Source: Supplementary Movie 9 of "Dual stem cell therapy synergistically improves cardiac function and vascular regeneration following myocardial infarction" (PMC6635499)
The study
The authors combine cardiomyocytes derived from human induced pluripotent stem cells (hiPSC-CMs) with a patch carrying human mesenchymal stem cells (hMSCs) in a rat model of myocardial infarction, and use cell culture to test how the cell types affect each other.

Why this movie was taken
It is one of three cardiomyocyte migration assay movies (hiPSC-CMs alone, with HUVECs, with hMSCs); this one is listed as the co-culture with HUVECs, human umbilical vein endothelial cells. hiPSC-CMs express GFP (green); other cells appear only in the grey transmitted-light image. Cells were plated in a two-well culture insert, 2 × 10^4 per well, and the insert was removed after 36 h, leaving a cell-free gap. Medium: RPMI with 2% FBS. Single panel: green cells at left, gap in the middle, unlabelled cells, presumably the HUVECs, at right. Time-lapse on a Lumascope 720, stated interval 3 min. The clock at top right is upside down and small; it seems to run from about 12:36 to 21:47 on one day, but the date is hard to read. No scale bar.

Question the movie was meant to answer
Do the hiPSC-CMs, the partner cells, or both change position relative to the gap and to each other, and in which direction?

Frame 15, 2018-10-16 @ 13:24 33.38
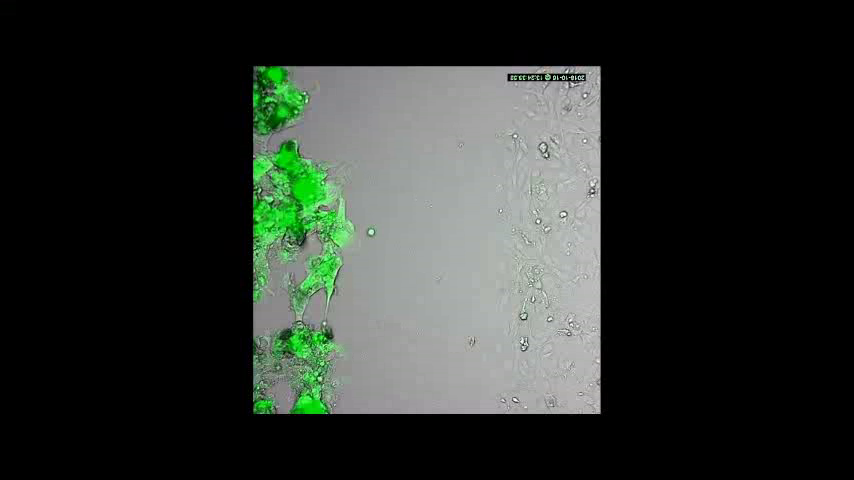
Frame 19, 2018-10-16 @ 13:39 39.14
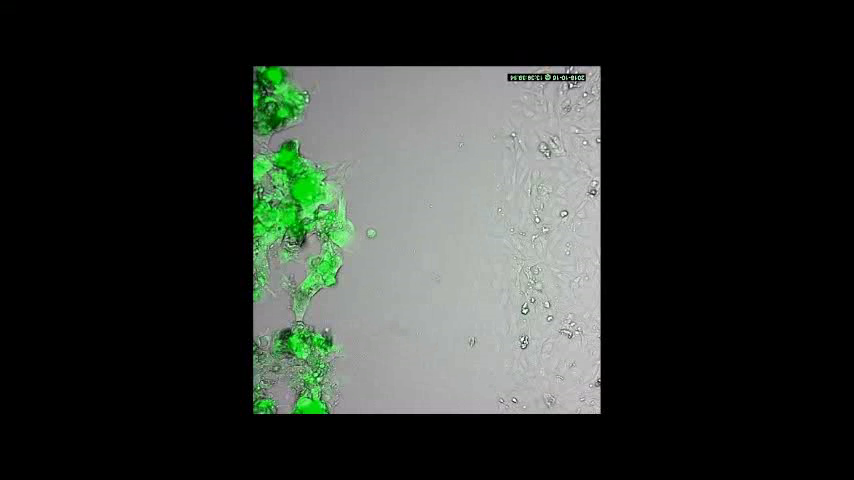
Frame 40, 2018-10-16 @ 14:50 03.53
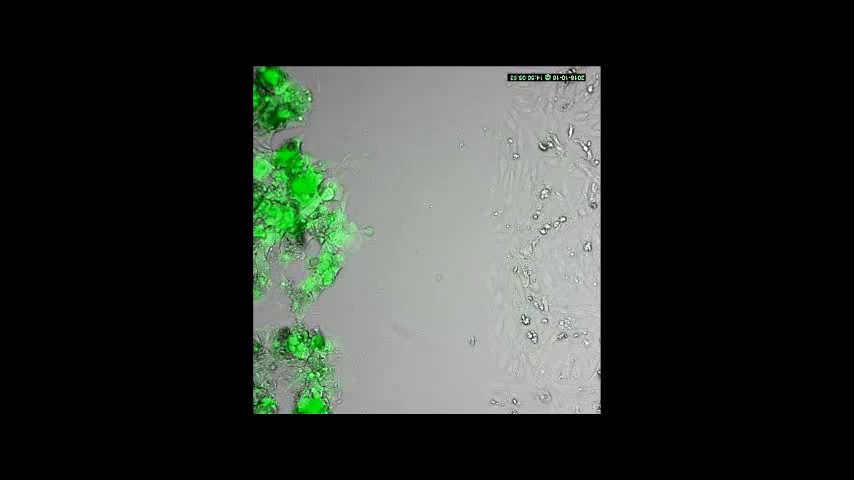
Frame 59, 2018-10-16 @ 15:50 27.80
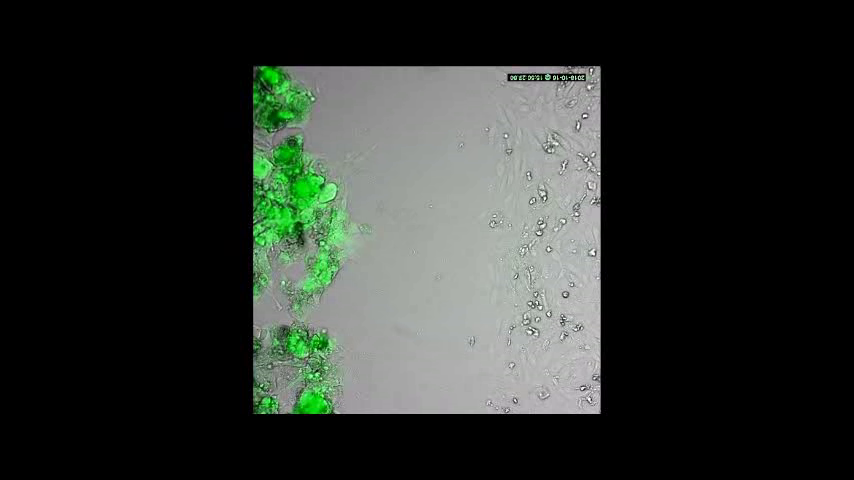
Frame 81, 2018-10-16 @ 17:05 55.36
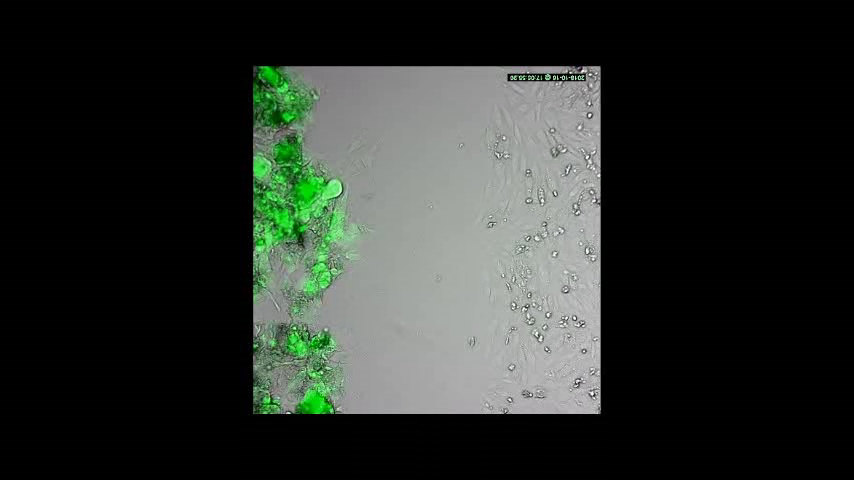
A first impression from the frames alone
GFP-poor flat cells leave the cardiomyocyte side and end up in the gap apparently detached from the clumps. Seen: faint wisps at the margin lengthen from about frame 15 to 66. By about frame 75 they look like separate translucent elongated cells ahead of the clump with no clear link back to it, and by frames 155 to 165 one is a distinct spindle with a fine process. The bright GFP clumps behind them hardly advance. Established: hiPSC cardiac cultures can contain non-myocytes, and flat cells normally migrate more readily than cardiomyocytes. Inference: this side contains two behaviours, an anchored cardiomyocyte mass and individually dispersing cells that could be stromal, dedifferentiating or GFP-low. A gap measurement from transmitted light would then score the wrong cell type as cardiomyocyte migration. An attached lamella too thin to see is still possible.

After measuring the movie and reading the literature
Two pale cells slip ahead of heart-cell clumps
In one movie, about two thin cells with no measurable green signal moved a short way out of a clump of green-labelled heart cells while the bright clump stayed put; what type of cell they are cannot be told from the movie, and the pattern was not reliably repeated in the two sister movies.

The first reader saw faint elongated cells leave the cardiomyocyte side with little GFP. Three tests that a strong version needs are missing or came out against it: identity cannot be stained for here, detachment depends on the threshold, and the pattern does not robustly repeat in the two sister movies.

What stands is narrower: two bodies, one field, one movie. Texture ahead of the upper clump margin rises more than threefold while an empty window stays flat and fixed specks in the gap do not drift. A fringe at frames 14-30 gives way to an inner flat cell and an outer spindle, followed by eye from about frame 86 to the end. The furthest textured point goes from x 349 to 393, but most of that is before frame 74; afterwards the centroids shift by about 1.5 and 6 px. They spread out and largely stop. The bright GFP edge there does not advance (318 to 310 px).

GFP in the two bodies exceeds the empty gap by more than 3 units in 0 of 27 time points each, against 27 of 27 for a single spread GFP-positive cell nearby. On textured pixels of the whole wisp region there is a small excess (+2.3), and colour is stored in coarse blocks, so trace GFP remains possible.

Identity is inference. The bodies arise at the cardiomyocyte margin, across an empty gap from the HUVECs. The reporter was introduced and sorted in iPSCs before differentiation, so stromal descendants should also be green, and transgenes can be silenced on differentiation, as shown for other reporters in murine iPSC-cardiomyocytes. GFP-poor is thus not evidence of a non-myocyte. TNNT2 at 98.72% argues against many contaminants; residual fibroblast-like cells are known in such cultures.

Does it bias the assay? In this movie the texture front gains 12-21 px and the GFP front 0-5 in 12 of 12 threshold pairs. In the hMSC movie, which carries the paper's claim, GFP gains 33 px at the most sensitive threshold, as much as texture; the cardiomyocyte-only movie shows little advance of either. So the confound is possible in one HUVEC field and not shown where it would matter.

The paper shows this assay in Supp Fig 15, without quantification or mention of pale cells; a reviewer raised a related doubt about why 98% pure beating cells would migrate. Nearest known work is a hiPSC-CM scratch assay. Overall: real, small, ordinary biology of unevenly labelled or slightly mixed cultures.

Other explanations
1. Thin lamellae of bright GFP cells (about 20%). For: pixels link to the clump early, and again late at low threshold; bodies barely travel after frame 74. Against: 0/493 and 0/468 linked at threshold 2.5 in 74-86 and 113-122; excess >3 in 0 of 27 time points.
2. Ordinary GFP+ cells dimmed by spreading, bleaching or colour blocks (about 20%, overlapping the GFP-low option). For: 16 px colour blocks; clump green falls 58 -> 44; +2.3 on textured pixels. Against: the spread GFP+ cell stays green in 27 of 27 (n = 1 control cell).
3. HUVECs crossing (<3%): arises at the left margin across an empty gap. HUVECs mis-seeded on the left, about 5%, untested.
4. Codec noise or drift (<3%): flat blank window, fixed specks. Some checker patches, e.g. near (378,182), are codec noise.

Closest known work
Nearest, PMC13593649 (opened, passages): hiPSC-CM scratch and Transwell migration, control front speed 6.2 um/h, 14.3 with infarct homogenate; low fibroblast markers by RNA. Same kind of assay; no comparison of labelled and unlabelled leading cells in the passages read. Left as new: only two GFP-poor cells ahead of a static GFP edge in one field.
PMC6978788 (opened, passages): hiPSC cardiac differentiations yield fibroblast-like non-CMs, about 10% CD90+ even in CM fractions; electrophysiology, not migration.
PMC4430251 (opened, passages): lactate selection gives over 90% cardiomyocytes; names fibroblasts, endothelial and smooth muscle cells as contaminants; no migration.
PMC4167328 (opened, passages): transgenes (luciferase, CD4) silenced during differentiation of murine iPSC to cardiomyocytes; supports the silencing rival; other species and reporter.
PMC7284308, PMC2933247: search results only, not opened.

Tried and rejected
Withdrawn: my first claim that label-poor material leads in movies 8 and 10; it depended on one GFP threshold. Withdrawn: steady migration of 13 um/h; the bodies barely move after frame 74. Rejected: codec noise and drift, HUVEC crossing. Not decided: detachment, trace GFP, identity (no stain). Two other debris specks (B, C) were unusable as drift references because their windows picked up other objects. Searches for GFP-poor leaders in this assay found none; weak evidence of absence.

